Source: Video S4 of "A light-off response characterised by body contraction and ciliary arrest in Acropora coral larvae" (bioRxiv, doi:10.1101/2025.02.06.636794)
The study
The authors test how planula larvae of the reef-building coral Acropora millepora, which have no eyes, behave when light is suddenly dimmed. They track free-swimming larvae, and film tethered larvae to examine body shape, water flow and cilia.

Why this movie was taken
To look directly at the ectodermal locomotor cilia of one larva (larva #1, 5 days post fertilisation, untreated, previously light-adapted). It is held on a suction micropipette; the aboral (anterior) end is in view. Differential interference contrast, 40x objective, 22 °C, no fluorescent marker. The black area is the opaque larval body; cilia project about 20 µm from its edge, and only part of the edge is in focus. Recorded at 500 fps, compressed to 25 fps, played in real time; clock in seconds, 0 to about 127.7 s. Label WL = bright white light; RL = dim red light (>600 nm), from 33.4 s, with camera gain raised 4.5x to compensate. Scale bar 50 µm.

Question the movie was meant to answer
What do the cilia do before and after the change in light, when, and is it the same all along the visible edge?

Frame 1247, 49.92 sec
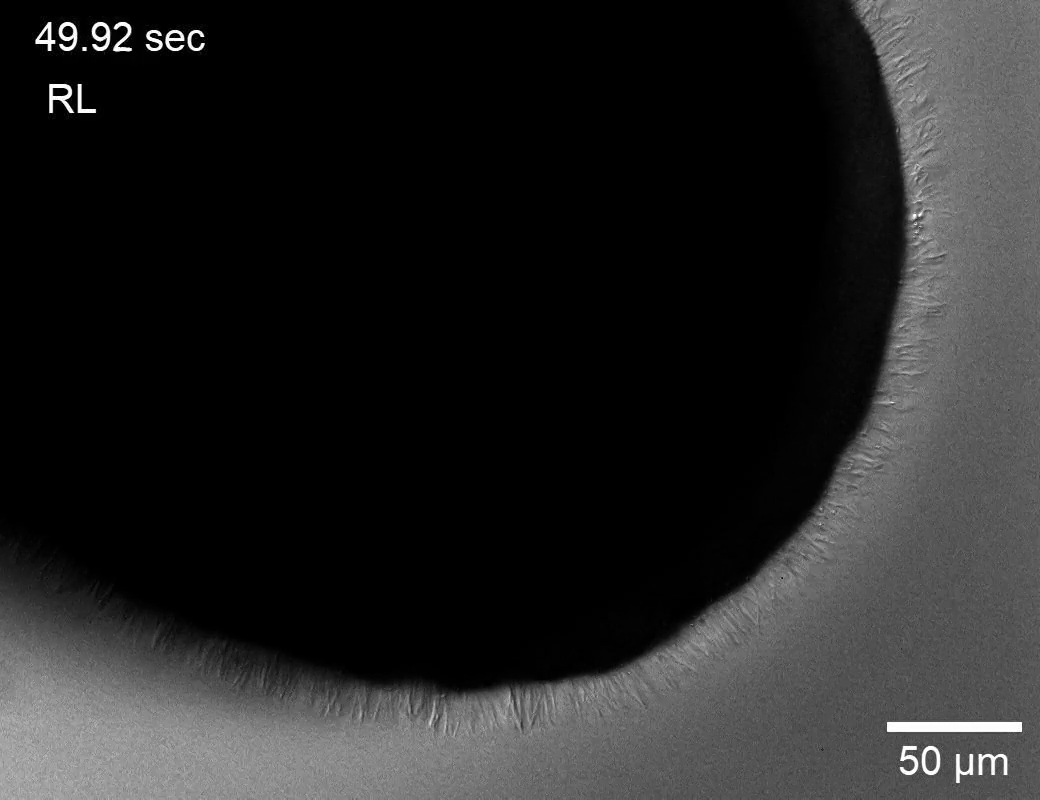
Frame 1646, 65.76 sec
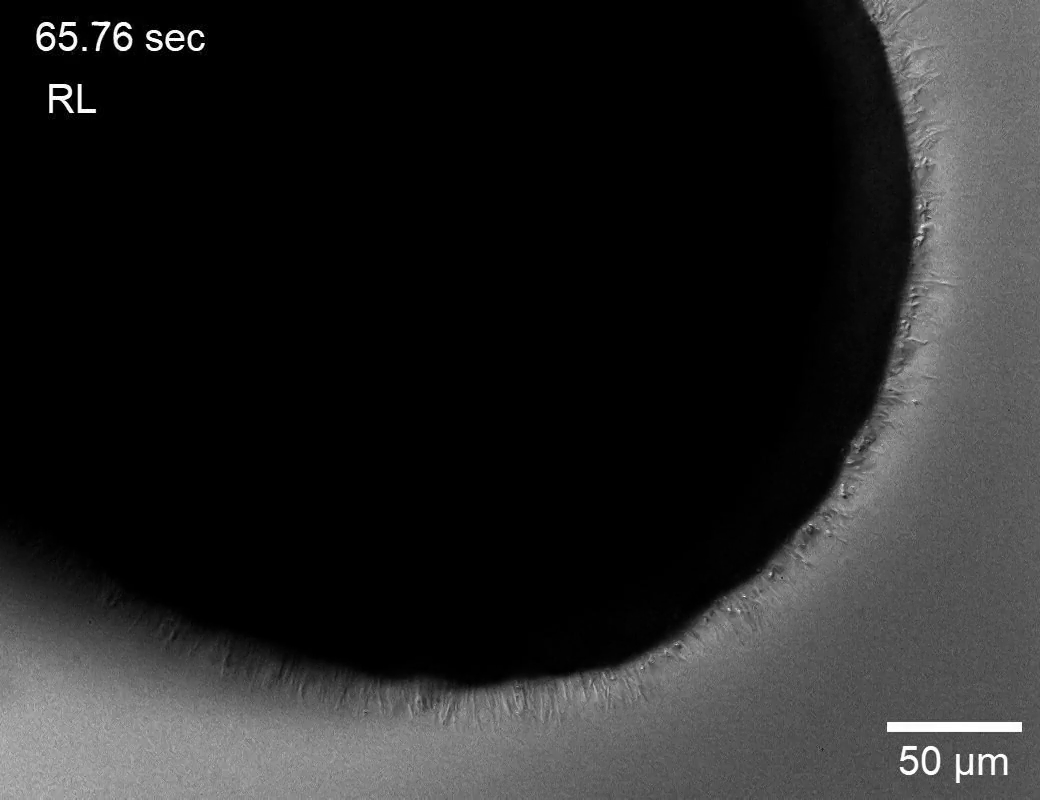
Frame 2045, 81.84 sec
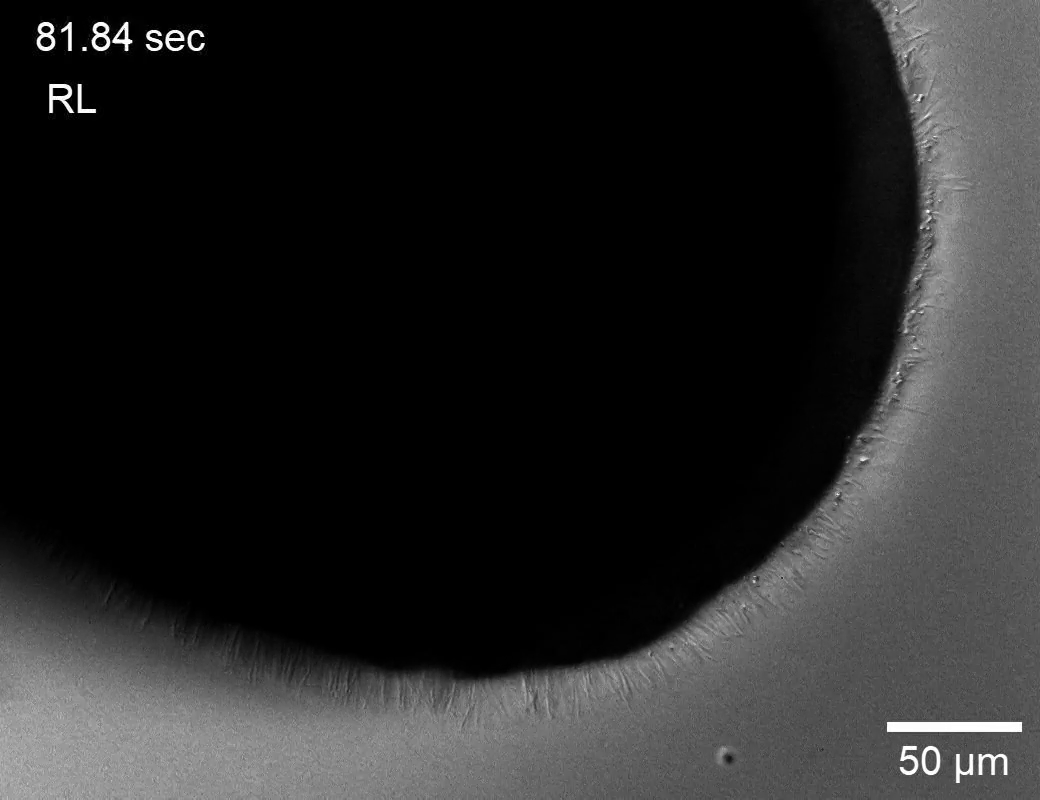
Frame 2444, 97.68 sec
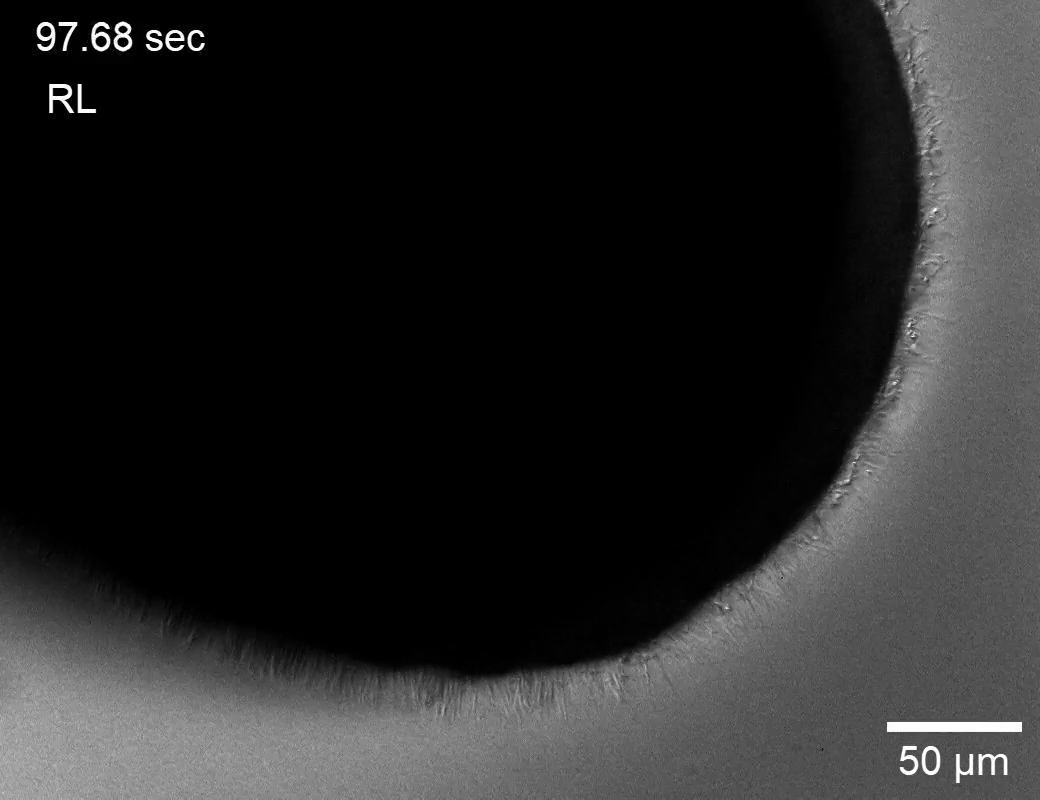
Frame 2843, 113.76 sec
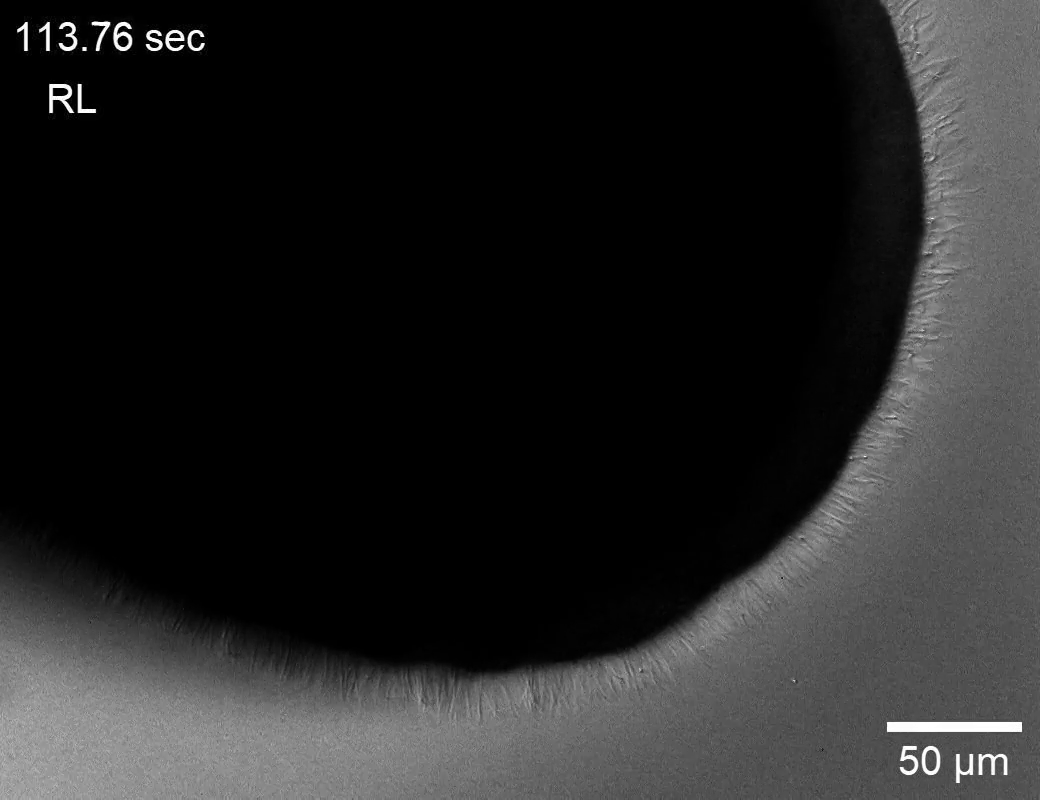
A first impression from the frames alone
Flank cilia stop last and restart first: region-specific thresholds rather than a simple travelling wave. Seen: bent cilia vanish from the curve at about 37.0 s but around the flank's widest point only by about 38.2 s. The flank beats again from about 51.6 s, while the lower margin holds to about 60 s. In the episode starting at 104 s the flank again stops last (about 108 s) and restarts first (about 114 to 115 s). Inference: a single wave running from curve to flank would most simply release the curve first. A shared inhibition that rises and falls, with a higher threshold in flank cells, gives last-in, first-out. Unequal stopping could turn a body with no eyes, but this tethered view does not test that.

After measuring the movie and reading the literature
Coral larva's front-end cilia resist stopping
After the light is dimmed, cilia near the likely front (aboral) pole of one coral larva kept beating through pauses that stopped the cilia further along its side, but in bright light the reverse happened once, so one fixed ranking of sensitivity does not explain it.

A coral planula swims with a coat of cilia and has no eyes. The first reader proposed that, when light is dimmed, the 'upper flank' stops last and restarts first because those cells need more of a shared inhibitory signal.

The test the mechanism needs, graded dimming in several larvae, cannot be run here, and the tests that can be run mostly weaken it. Resampling edge segments, only one of four order comparisons is firm: at the second arrest the flank stops 6.5 s after the curve (3.8 to 7.0), by motion; by posture even this is uncertain. The first stop lag, about half a second to a second, and both restart leads have intervals that reach or cross zero.

By eye the direction is nonetheless consistent in red light. After dimming, the curve stops at about 37 s while bent cilia persist at the widest point until about 38 s. Two later pauses, at 78-81 and 88-92 s, stop the curve while the middle flank beats. At the full arrest the curve stops at about 98-103 s and the flank at about 107-108 s, and the widest patch recovers at about 115 s. That is 4 of 4 red-light pauses in one larva, with focus drifting against the curve late on. The kymograph resembles the authors' own.

White light breaks the rule. Of two clear pauses there, one affects both regions and the other, at about 23-28 s, stops only the flank while the curve beats, with edge sharpness about unchanged. The authors' figure shows the same. Under a single inhibition with fixed thresholds this should not happen. In the second filmed larva, the region that stops last does not recover first.

What survives is narrower: in this larva, after dimming, a zone near the likely aboral pole tends to resist arrest. That this zone is the pole is inferred from the oral pore lying opposite it. One of six larvae in Fig. S4 shows the same order in water flow. The cause is untested, and so is any effect on turning.

The paper states the restart order, plots the late patch and the later pauses, and suggests separate aboral control, although its text calls the first stop simultaneous. Its published version stresses that the pattern is not stereotyped. An annelid parallel is the apical crescent cell, which beats while other cilia are arrested. I judge this mostly in the source paper, with the fixed-threshold claim unsupported.

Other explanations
(a) Shared inhibition with a fixed higher threshold on the flank, as first proposed: about 10%. For: nested pauses in red light, 4 of 4. Against: flank still while the curve beats for about 5 s in white light; larva #2; restart leads not secure. A threshold that changes with light is not excluded.
(b) Slow signal advancing to the pole and retreating: about 15%. For: second stop moves from d about 100 to 200 over about 98-104 s, then the flank at about 107-108 s. Against: first stop is near-simultaneous over d 73-208.
(c) Unordered local patchiness, with the red-light order a coincidence of few events: about 20%. For: wide resampling intervals, white-light reversal, and the authors' wording 'temporal variability and spatial heterogeneity'. Against: 4 of 4 red-light pauses agree.
(d) Focus drift: about 5%. For: curve blurs late. Against: upright curve cilia remain visible and the authors' periodicity plot agrees.
(e) One-way travelling wave: not favoured in larva #1, though in larva #2 the authors report progressive spread.

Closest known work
PMC13245902 (published version of the source; opened by search terms) is nearest: same larva, same recovery at d=200-370 um, same aboral remark, and 'rather than a uniform or stereotyped propagation pattern'. Left as new: only a named late-stop order at the second arrest, the two intermediate curve pauses, and the point that the white-light pause breaks a fixed ranking; all are visible in its Fig. 4Aii. PMC5531833 (Platynereis; opened): the apical crescent cell beats while the other bands arrest; an annelid with mapped neurons, and a single cell. PMC13499137 (Nematostella; opened): compares aboral, side and oral cilia; baseline beating unchanged by MgCl2; no arrest order in the passages read. PMC7572417 (A. tenuis step-down response; not opened). PMC7017327 (review; not opened).

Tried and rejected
Raw decorrelation: dominated by texture and gain, replaced by registered differences and posture. Per-segment step fits for restart 1 and flank stop 2 are weak; half-level crossings at d 340-375 and d 245-310 are unreliable because beating is intermittent; resampling then showed 3 of 4 order comparisons insecure by both measures. The automatic pause detector missed the curve arrest after 37 s because its floor shifts with focus, so that pause is counted from frames and step fits instead. Its brief flank flags at 2.4-3.6 and 31.4-32.9 s in white light appear under only one flank definition each and are not counted as clear pauses. Larva #2's automatic kymograph was spoiled by edge-trace errors. Video S2 regional flow was not quantified because the body reshapes.

